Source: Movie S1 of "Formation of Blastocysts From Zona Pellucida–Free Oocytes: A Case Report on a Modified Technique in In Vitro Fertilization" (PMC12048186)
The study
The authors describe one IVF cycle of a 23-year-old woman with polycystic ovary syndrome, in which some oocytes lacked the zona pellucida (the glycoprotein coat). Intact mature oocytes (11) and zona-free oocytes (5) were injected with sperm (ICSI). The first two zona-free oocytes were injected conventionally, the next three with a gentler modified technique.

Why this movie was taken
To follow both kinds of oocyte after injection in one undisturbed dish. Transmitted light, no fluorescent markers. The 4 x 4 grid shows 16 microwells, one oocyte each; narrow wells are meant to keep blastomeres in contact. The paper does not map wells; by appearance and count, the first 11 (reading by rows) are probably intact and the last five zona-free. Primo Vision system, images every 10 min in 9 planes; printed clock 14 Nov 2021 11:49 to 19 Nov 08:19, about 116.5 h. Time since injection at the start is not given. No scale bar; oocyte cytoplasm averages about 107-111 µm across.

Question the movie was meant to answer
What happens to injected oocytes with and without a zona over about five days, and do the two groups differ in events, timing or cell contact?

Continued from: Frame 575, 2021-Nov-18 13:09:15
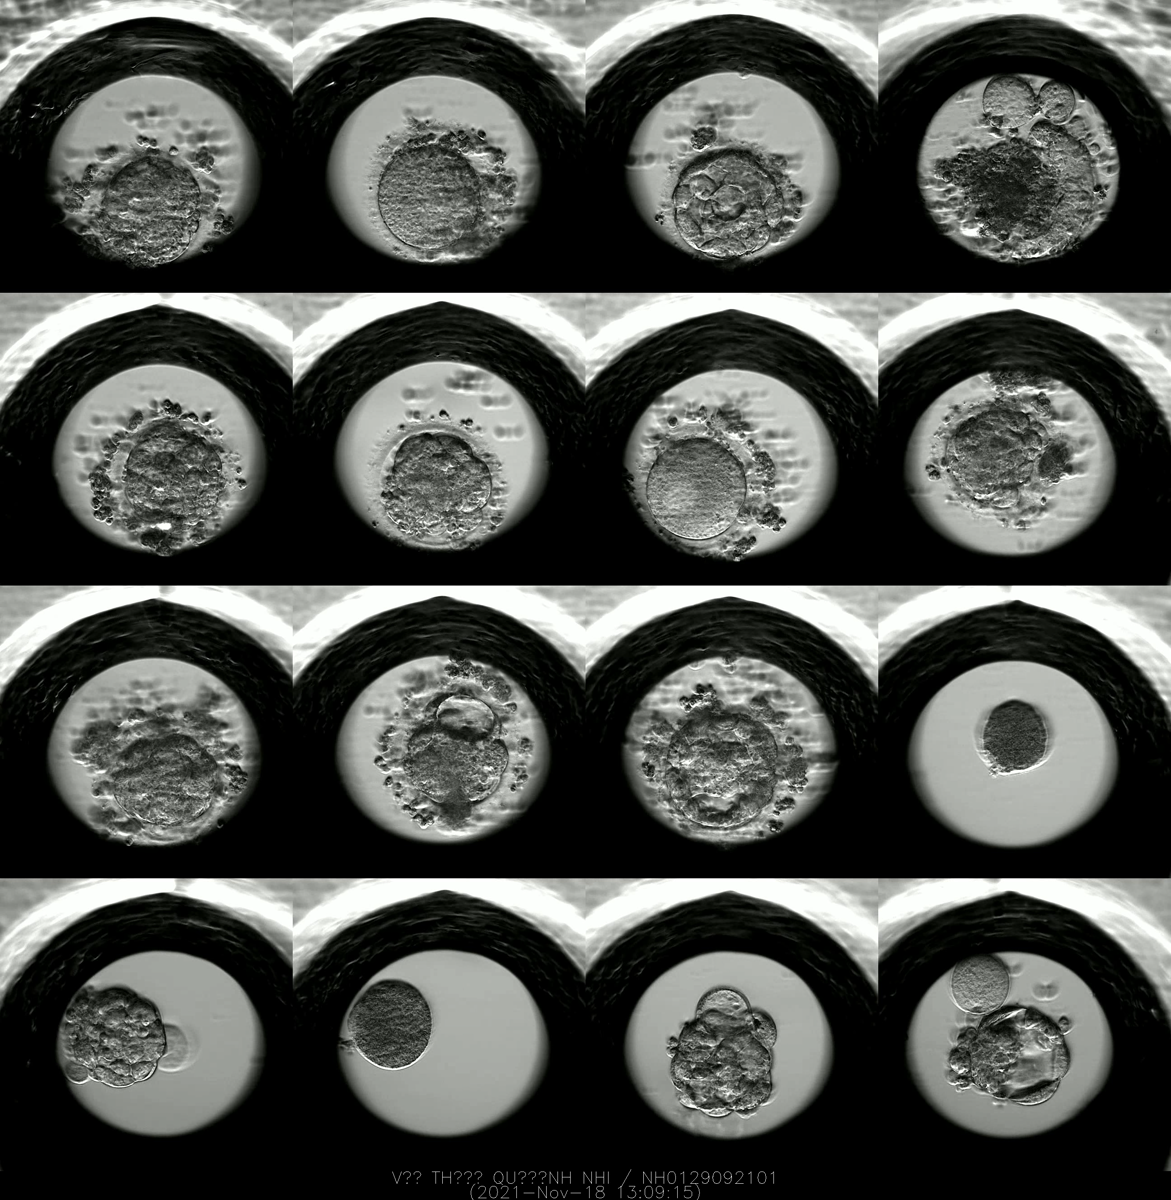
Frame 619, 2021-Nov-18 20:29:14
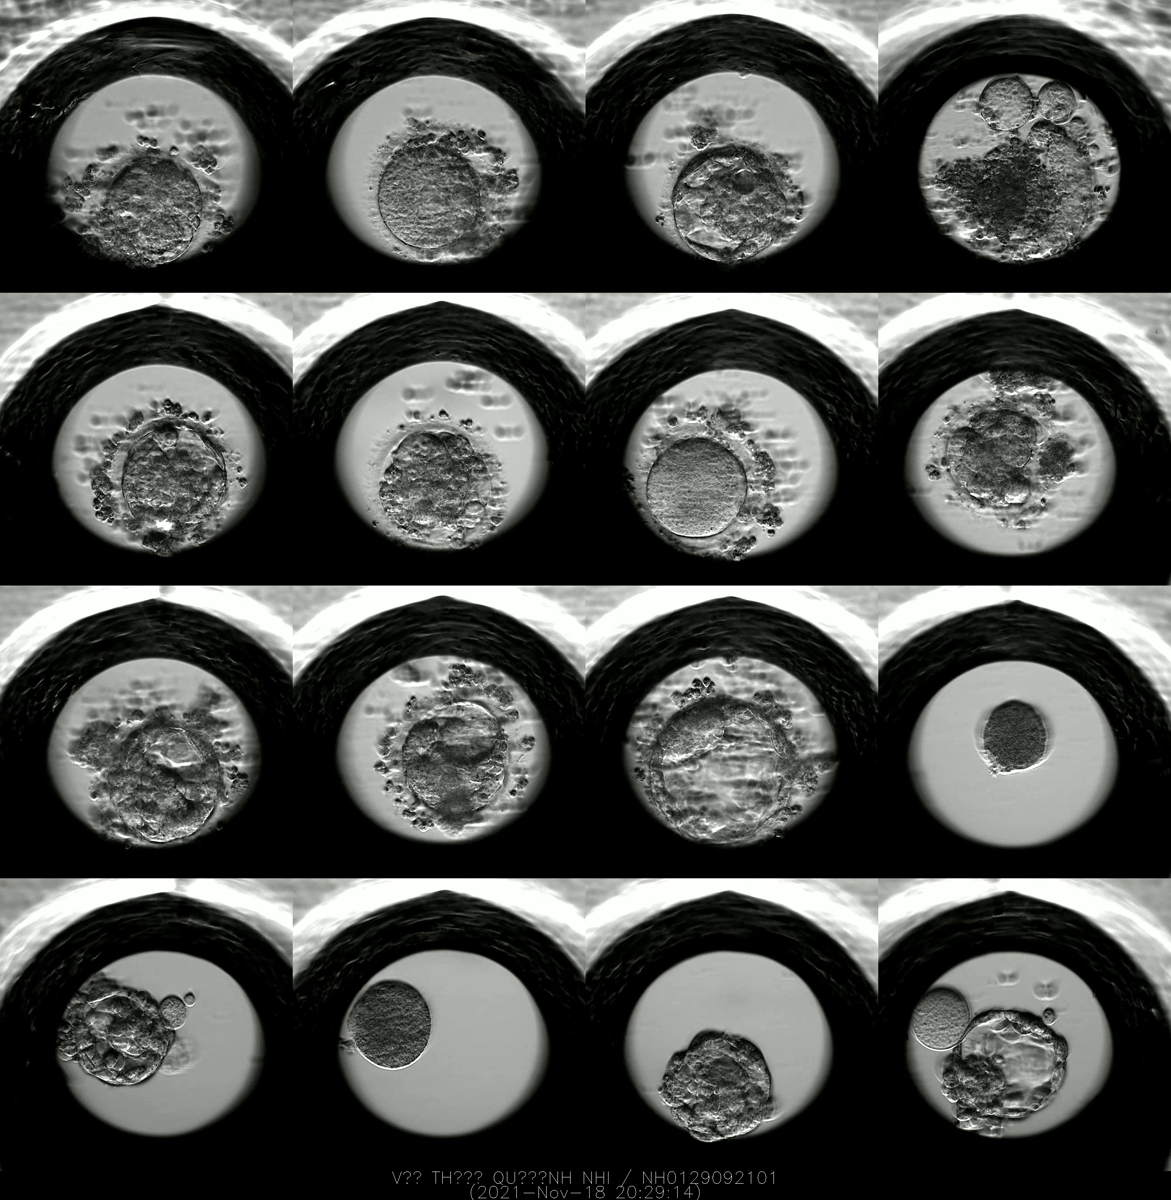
The cavitating embryos are now becoming blastocysts, with or without a zona. The eleventh intact embryo expands fastest: its cavity enlarges from about 16:49, leaving a thick cell cap at one pole, probably the inner cell mass, and a thin trophectoderm-like wall. Continued ion and water transport is probably stretching that wall, and the zona with it.

The fifth bare embryo's cavity shrinks abruptly between about 15:09 and 15:29, then refills over the next two hours into a rounder sphere, as expected if a leaky or contracting epithelium reseals. A dense clump remains on one side, inner cell mass or excluded cells; the large cell stays outside. The fourth's domes disappear by about 18:09, when it is round with a smooth rim, and a crescent-shaped cavity opens beneath that rim around 18:30-18:50. By 20:29 it is smaller, with only small clear spaces left. This fits transient cavities better than stable vacuolated cells. The second rounds up and by 20:29 has clear spaces inside a continuous thin rim, so it is probably cavitating too.

The ninth intact embryo opens a cavity and the third fills its zona. The tenth's side space becomes less distinct, favouring a changing cavity. The second and seventh remain undivided.

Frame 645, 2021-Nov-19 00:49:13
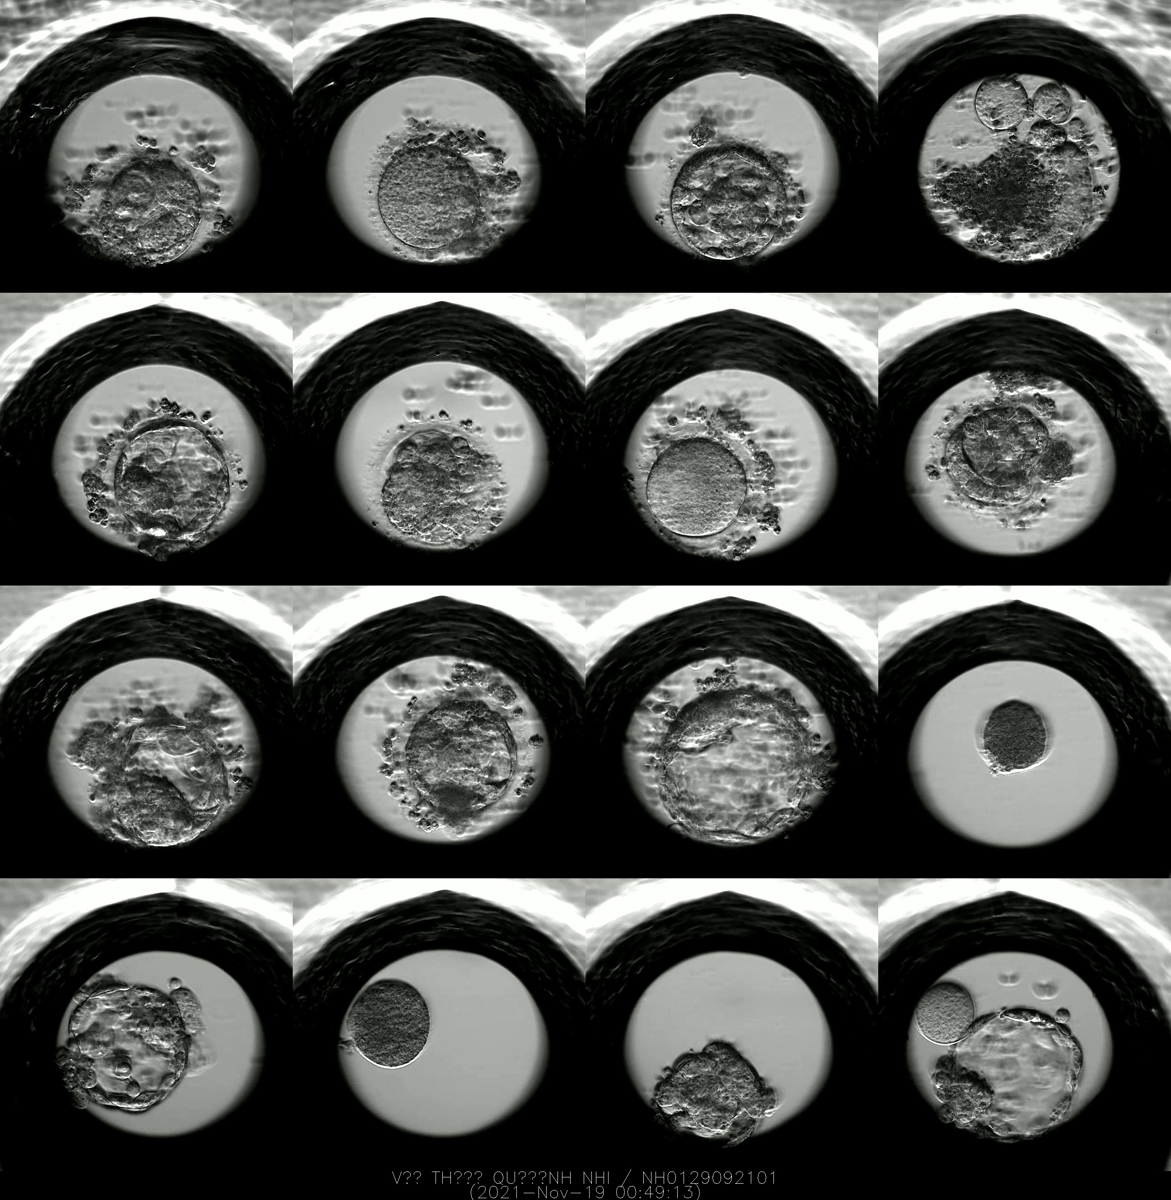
Blastocyst expansion now includes a second bare embryo, showing again that a zona is not needed to seal an epithelium and inflate it. The second zona-free embryo's spaces join inside a thin cellular rim by about 22:00 and its outline area grows by roughly a third between 20:29 and 00:49. A denser cell group lies against one wall from about 23:10, possibly inner cell mass, though clumps outside its edge and a round body inside leave its lineages unclear. The fifth's cavity enlarges steadily, stretching its wall while the dense clump stays at one side and the large cell outside. The fourth opens scattered clear spaces around 22:00-00:10 but is contracted, dense and lobed again by 00:49, so its epithelium may leak or be failing.

Among intact embryos, the fifth opens a broad cavity by about 23:30, and the ninth's enlarges over a dense cell mass. The eleventh keeps its cap and large cavity; I see no hatching. The tenth loses its side space by about 22:00, supporting a collapsible cavity over a vacuole. The second and seventh remain undivided.

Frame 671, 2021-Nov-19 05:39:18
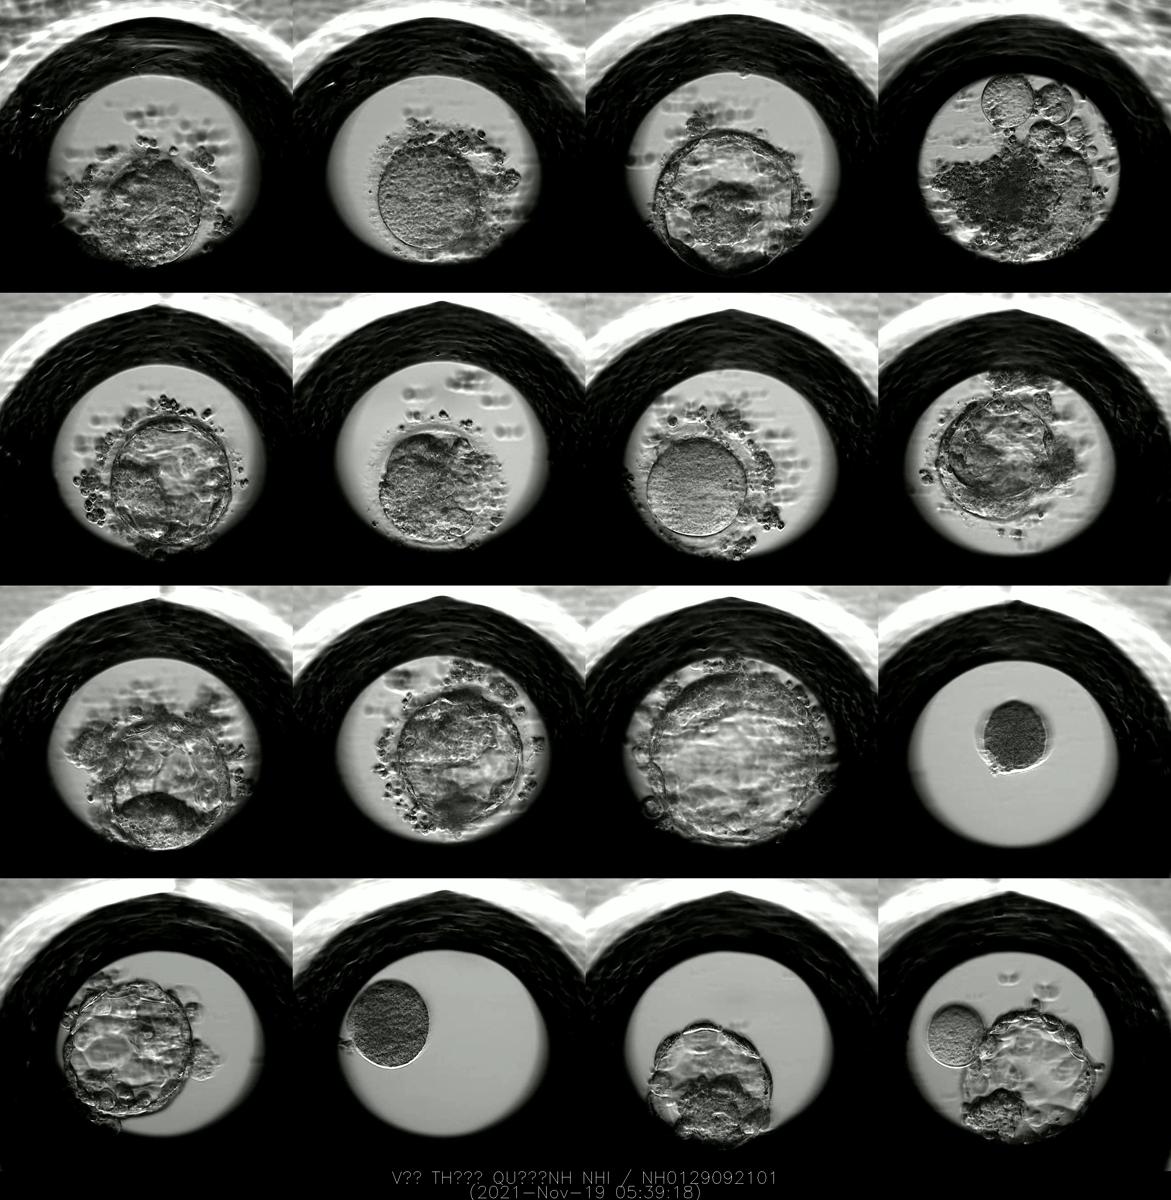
The fourth zona-free embryo is re-inflating, so all three surviving bare embryos have now formed a cavity. This corrects my worry that its epithelium was failing. It is dense and lobed until about 02:10, shows a small clear space by about 02:50, and by 05:39 has a broad cavity, a thin rim and a dense mass at its base, possibly inner cell mass. Its outer cells have probably resealed their junctions, letting pumped ions and water accumulate again.

The second expands until about 02:50, then partly collapses by 03:09-03:29, losing about a tenth of its outline area and exposing a rounded dense mass on one wall, a good candidate for inner cell mass; it has refilled by 05:39. The fifth stays expanded until about 04:29, then shrinks and its wall becomes scalloped by 05:39, a partial collapse like its earlier one, probably leakage or contraction. Its large cell remains outside, undivided.

Among intact embryos, the third expands around a dense mass, the eighth opens clear spaces, and the tenth enlarges with a cavity again. The eleventh's cap flattens as its cavity fills; I cannot confirm hatching. The first shows no clear cavity. The second and seventh stay undivided.

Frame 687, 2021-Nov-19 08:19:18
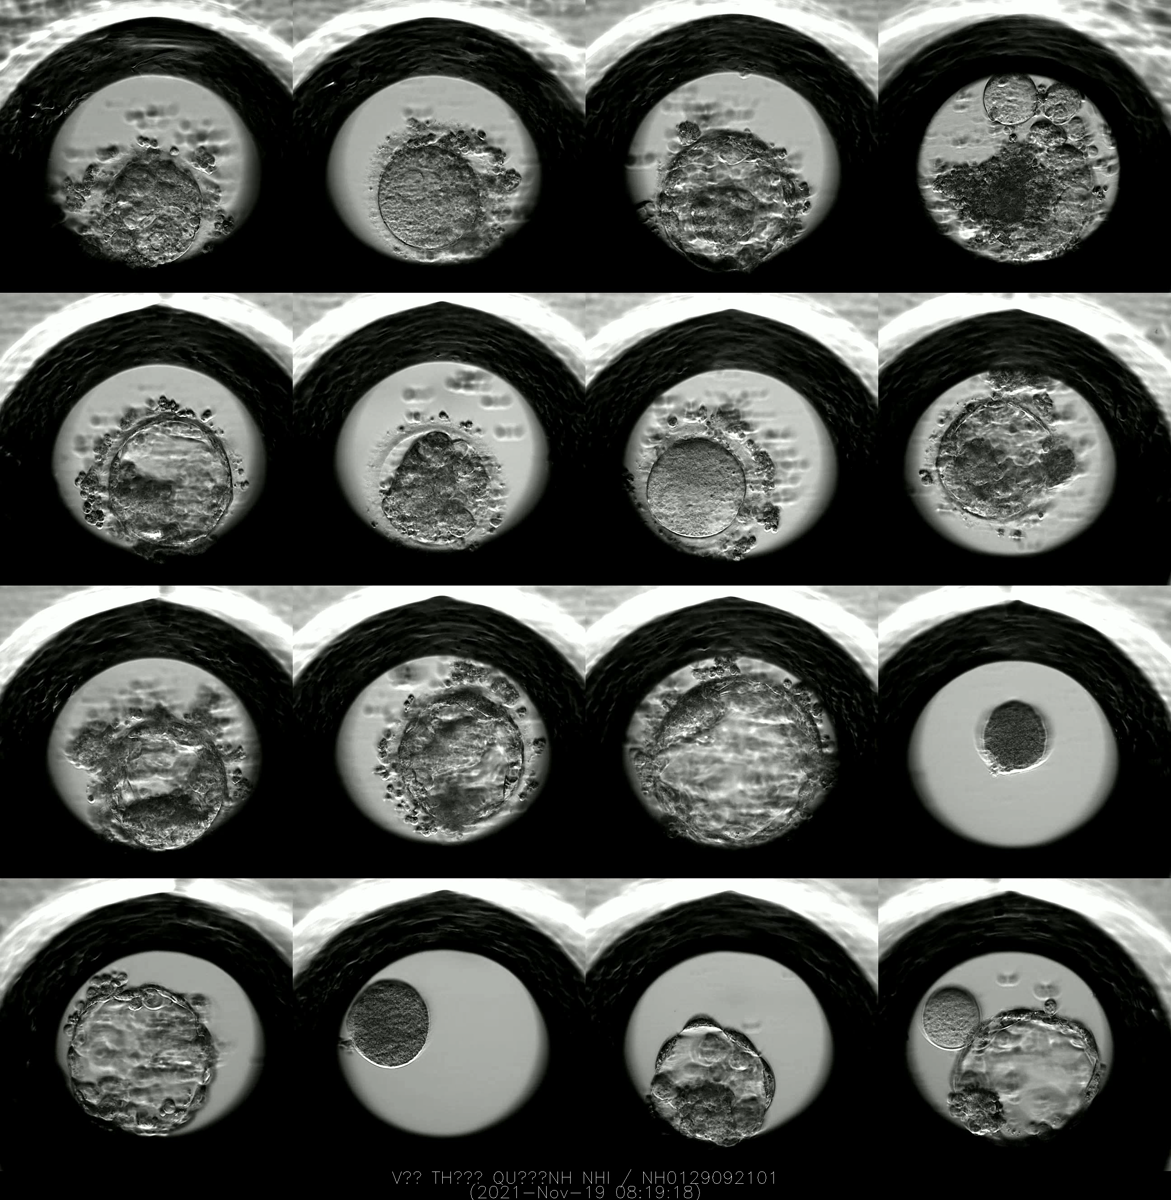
The blastocysts keep cycling between inflation and leakage, as expected when ion pumping stretches an epithelium whose junctions give way and reseal. The second zona-free embryo expands most, becoming a larger sphere with a thin rim. The fifth re-inflates and smooths its scalloped wall, so its earlier shrinkage was a recoverable collapse; its large cell is still excluded and undivided. The fourth narrows around 07:00 but keeps a cavity above its dense base, probably a partial collapse.

Intact embryos behave alike: the fifth's cavity broadens, while the third, expanded until about 07:59, loses its clear cavity by 08:19. The sixth draws away from its zona as a lobed mass. The eleventh's cap changes shape without clear hatching.

Overall, the three bare oocytes that survived injection all cleaved, compacted and cavitated on an overlapping schedule. Two lysed early, and intact oocytes two and seven never divided. Cavities alone do not show chromosomal normality or developmental competence.

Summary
Injected human oocytes complete meiosis, assemble pronuclei and cleave without growing. Their blastomeres then adhere, seal an outer epithelium and pump fluid into a cavity. Two zona-free oocytes lost membrane integrity on 14 November, the first between 12:20 and 12:38, the third after swelling by about 15% in diameter. The other three gained probable polar bodies between 13:40 and 15:00; the fifth showed a pronucleus by about 18:00 and all three had pairs by 22:00. They divided on 15 November, between about 08:09 and 12:50, roughly two hours after pronuclear loss. Two reached four cells by 23:30 that night and about eight around midday on the 16th; the fifth stayed irregular. All three compacted on the 17th, probably through E-cadherin and actomyosin tension. Cavities appeared from about 10:10 on the 18th, with shrinkage and refilling in all three; all had cavities at the end. Among intact oocytes, the second and seventh never divided, the fourth's development was unclear, and at least six of the others formed probable cavities.

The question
The movie answers partly. Zona-free oocytes that survived passed through the same main events as intact ones: pronuclei (15 November 04:58), cleavage (21:50), compaction (17 November 22:19) and cavitation (19 November 08:19). First cleavage and cavitation overlapped in timing, although the eleventh intact embryo began third cleavage about 6–8 hours before the better bare embryos. Early lysis appeared only in the bare group. Bare daughters separated or shifted and then regained contact, whereas zonae kept intact daughters packed. Adhering cumulus cells hide early intact stages, groups are small, and well identities are inferred. The movie cannot isolate the well's contribution, compare injection techniques or establish developmental competence.

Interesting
1. All three bare zygotes gathered fragments around the first cleavage site, but so did at least the fifth and sixth intact zygotes. Lack of a zona is therefore not the whole cause; a fragile cortex shared by this patient's oocytes may contribute. I am confident of the fragments, not the cause. Imaging actin and myosin in donated zygotes, with and without zona removal, would test this.

2. The fifth bare embryo excluded one large blastomere that tried to divide on 16 November (about 12:10–15:30), split into lobes and returned to a single sphere of almost the same size. It then stayed whole while its neighbours made a blastocyst. Failed cytokinesis could have left it polyploid, and it may be weakly contractile. Reverse cleavage occurs in about a quarter of biopsied human blastocysts (PMC9356443). The failed division and exclusion are clear, the link between them is a guess. Sequencing the cell separately, counting its nuclei and measuring cortical tension would help.

3. The fifth bare blastocyst shrank and refilled twice, around 15:29 on the 18th and 05:39 on the 19th, and the second shrank once, around 03:10 on the 19th. Collapse therefore does not require a zona's resistance; junction leakage, cell division or contraction could trigger it. I am fairly sure of the cycles. In zona-intact blastocysts, collapse is associated with lower euploidy and pregnancy rates (PMC10546075). Tracer dyes, junction imaging and Na⁺/K⁺-ATPase inhibition could separate leakage from reduced pumping.

